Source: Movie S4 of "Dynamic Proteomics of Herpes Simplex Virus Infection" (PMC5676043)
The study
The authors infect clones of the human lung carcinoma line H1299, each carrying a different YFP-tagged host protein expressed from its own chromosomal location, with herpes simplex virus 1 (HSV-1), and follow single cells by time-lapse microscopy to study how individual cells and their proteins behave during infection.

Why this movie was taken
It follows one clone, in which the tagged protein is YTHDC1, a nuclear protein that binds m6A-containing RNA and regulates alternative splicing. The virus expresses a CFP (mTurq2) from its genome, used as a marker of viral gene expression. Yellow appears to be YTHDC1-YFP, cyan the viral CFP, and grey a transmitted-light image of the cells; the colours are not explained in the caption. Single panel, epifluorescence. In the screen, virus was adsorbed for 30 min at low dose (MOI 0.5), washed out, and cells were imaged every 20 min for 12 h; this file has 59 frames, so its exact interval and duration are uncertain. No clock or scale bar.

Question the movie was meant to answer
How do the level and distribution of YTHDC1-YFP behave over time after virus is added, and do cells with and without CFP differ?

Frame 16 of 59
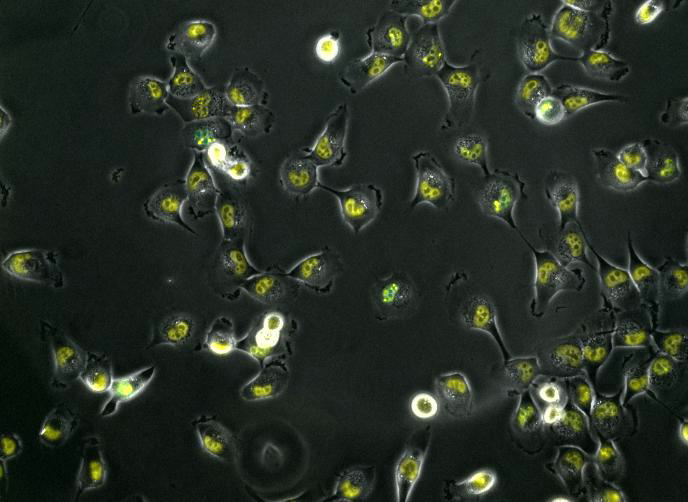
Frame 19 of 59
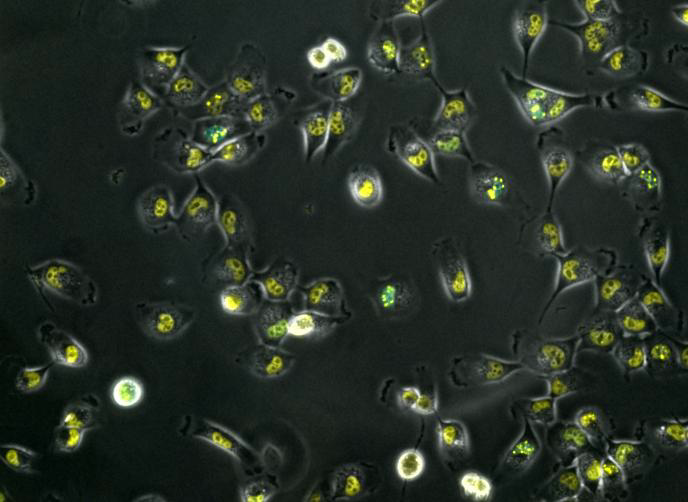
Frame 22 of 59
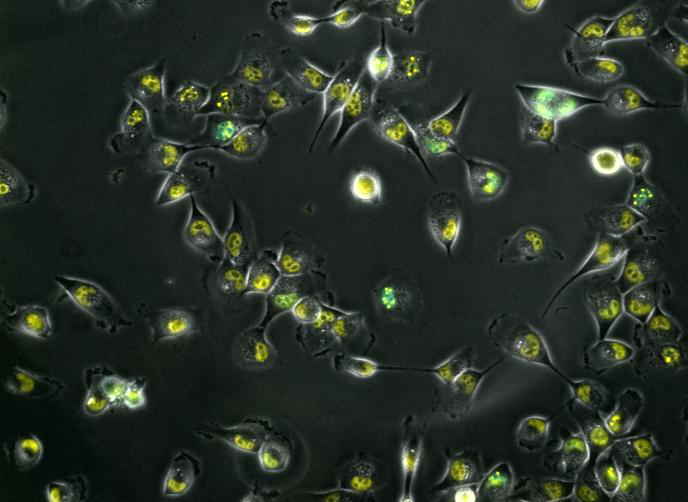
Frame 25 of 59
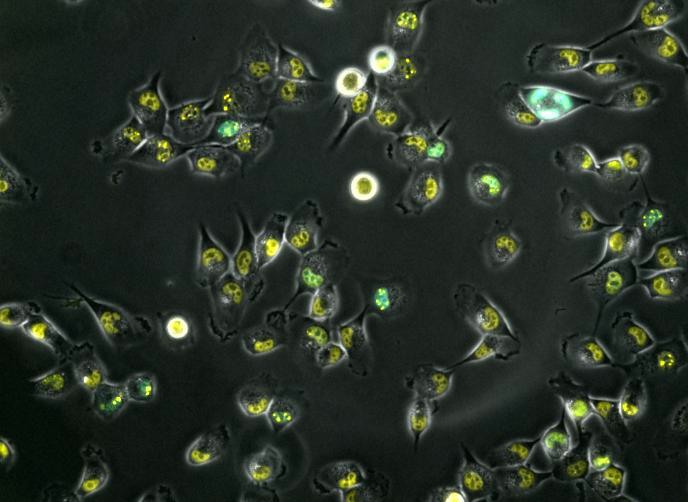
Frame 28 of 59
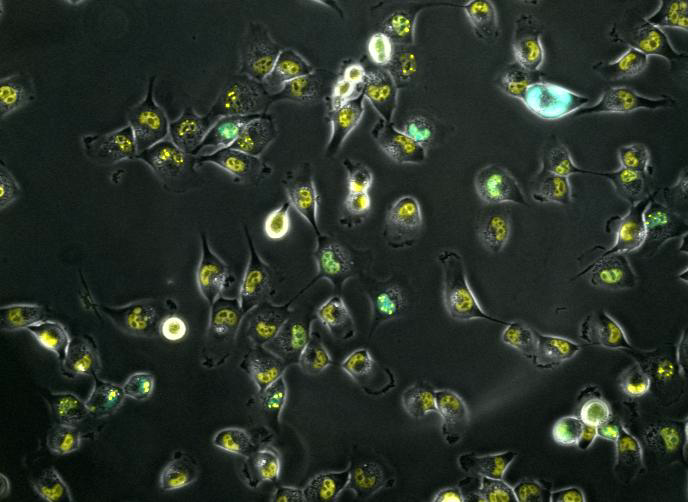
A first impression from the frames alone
Lasting YTHDC1 foci go with weak viral expression, while the brightest cells lack visible foci: foci may mark a restrained infection. Frames: two upper-left cells keep sharp foci for roughly 35-40 frames with little or no CFP, and the central cell keeps foci or coarse bodies with moderate CFP that never reaches the syncytium's level. The syncytium loses its coarse foci as CFP climbs (frames 20-25), and the cell to its right loses visible foci as CFP strengthens (about frames 40-47). Inference: cells may follow two courses, foci retained with low output, or foci dissolved with high output. Foci could then mark a stalled or host-restrained genome rather than damage that grows with viral expression. Main alternative: strong CFP and cell thickness hide foci in the merged image.

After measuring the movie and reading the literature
YTHDC1 foci do not reliably mark weak infection
A few cells keep bright nuclear spots of YTHDC1 for many frames with no visible viral reporter, but other cells keep spots while the reporter is strong or lose them while it is only moderate, so in this movie spots do not separate weak from strong infections.

Tests that would settle this, viral stains of tracked cells, raw YFP and a mock movie, are not available. What follows is what the merged video can show.

HSV-1 gathers the nuclear m6A reader YTHDC1 into foci. The first reader proposed two courses: foci kept where viral output is low, dissolved where it is high.

The first half is seen in a few cells. Five cells checked by eye hold foci for many frames without visible CFP; four stay silent to the end, two of them sisters that gain foci together about ten frames after dividing. The fifth, cell A, one of the first reader's likely examples, becomes CFP-positive at about frame 56. A control tag, SUMO2, gives 0 of 79 tracks with such runs.

The rule is not supported. The central cell keeps foci at high CFP. Cell r20 stays flat at moderate CFP and loses its foci where an added spot would have been obvious. Loss in the cell right of the syncytium coincides with rounding, and the late syncytium is not readable. Early focus strength does not predict CFP in S4 (rho 0.03, n=16, too few to exclude a moderate effect) or in S3 (rho -0.06). Long low-CFP focus runs are commoner in S3 tracks that do express CFP, 35 of 124, than in silent ones, 15 of 121.

Some measurements favour the first reader. In S4 long runs lean to silent tracks, 5 of 29 against 1 of 17. The fraction of flat nuclei with foci falls as CFP rises. In S3, time with foci relates weakly to lower maximum CFP (rho -0.24). Small counts, masking and rounding respectively weaken these.

My account is an ICP0-dependent response loosely timed to the reporter. The ICP0 requirement, foci in some ICP8-negative cells and raw YTHDC1 foci under CFP at 9 h are the authors' results; ICP0 also assembles TDP-43. For SLTM, foci lead CFP in 69 of 74 tracks. For YTHDC1 they do not as a rule: at the same thresholds 3 tracks have foci first, 3 are within one frame and 5 have CFP first. I therefore narrow my earlier claim.

That silent cells contain virus is inferred. A, B and D neighbour one infected cell, so an effect from neighbours is not excluded. What is new beyond the source is only the fate of these few cells. The frame interval is uncertain, so frames, not hours, are given.

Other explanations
(a) Two courses, foci marking a restrained genome: about 10% as a rule. For: 4 cells silent to the end; 5/29 v 1/17 long-run tracks in S4; focus fraction falls with CFP; S3 time-with-foci rho -0.24. Against: A later expresses; central cell and r20 break the pattern; early-focus correlations null; S3 long runs are commoner in CFP-positive tracks, 35/124 v 15/121. Deciding test (viral stain, raw YFP) cannot be run here.
(b) A subset is abortively or division-arrested infected: about 25%, compatible with the main account. For: sisters B and D, silent after division. Against: n=1 division; the mother had no CFP, whereas the paper's effect concerns cells already expressing CFP (Fig 5I-K).
(c) Loss of foci is only masking: about 15% for all losses. For: right-hand cell and late syncytium. Against: r20, the one cell where the spot test has power.
(d) Silent foci are independent of virus in that cell (stress, cell cycle, neighbour signal): about 20%. For: 3-5% baseline above threshold; A, B and D all lie beside one infected cell; no mock movie. Against: CFP-negative mean is nearly flat and ΔICP0 virus does not raise CV (Fig 7D, F), but population means could hide a few cells.

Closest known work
PMC5676043 (opened), nearest: the source. Same: ICP0-dependent YTHDC1/SLTM foci, before viral DNA replication in some cells, and an SLTM example with foci before CFP. Left as new: the single-cell fate of a few YTHDC1 cells (4 silent to the end, 1 late expresser, 1 real dispersal).
PMC13710640 (opened, passages): ICP0 is necessary and sufficient for nuclear TDP-43 assemblies, which still form with DNA replication blocked or ICP4 or ICP8 missing. Same kind of event; differs in protein, cell line and fixed imaging.
PMC6570482 (opened, passages): single-cell HSV-1 study with abortively infected cells; no YTHDC1 foci in the passages read.
PMC8531360 (opened, passages): HSV-1 redistributes SRSF2 and paraspeckle parts at 4 h; no link to restrained output in the passages read.
PMC8124827 (title/abstract only): SAFB granules in heat stress.

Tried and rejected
Full-resolution unmixing failed: chroma too coarse, clipping. A first spot-injection test used a window percentile and some wrong syncytium coordinates; replaced. Track counts include perimitotic cells and split nuclei, so S4 silent tracks were checked by eye; 273/356 and 295/444 are fragments of single cells. Tracks B and D merged backward; dense frames show a real division. The upper-centre cell was not measured. The claim 'foci first' was tested at nine threshold pairs: robust for SLTM, fails as a rule for YTHDC1. The S4 excess of long runs in silent tracks (5/29 v 1/17) was not pursued: counts are small, tracks fragment, and S3 runs the other way.

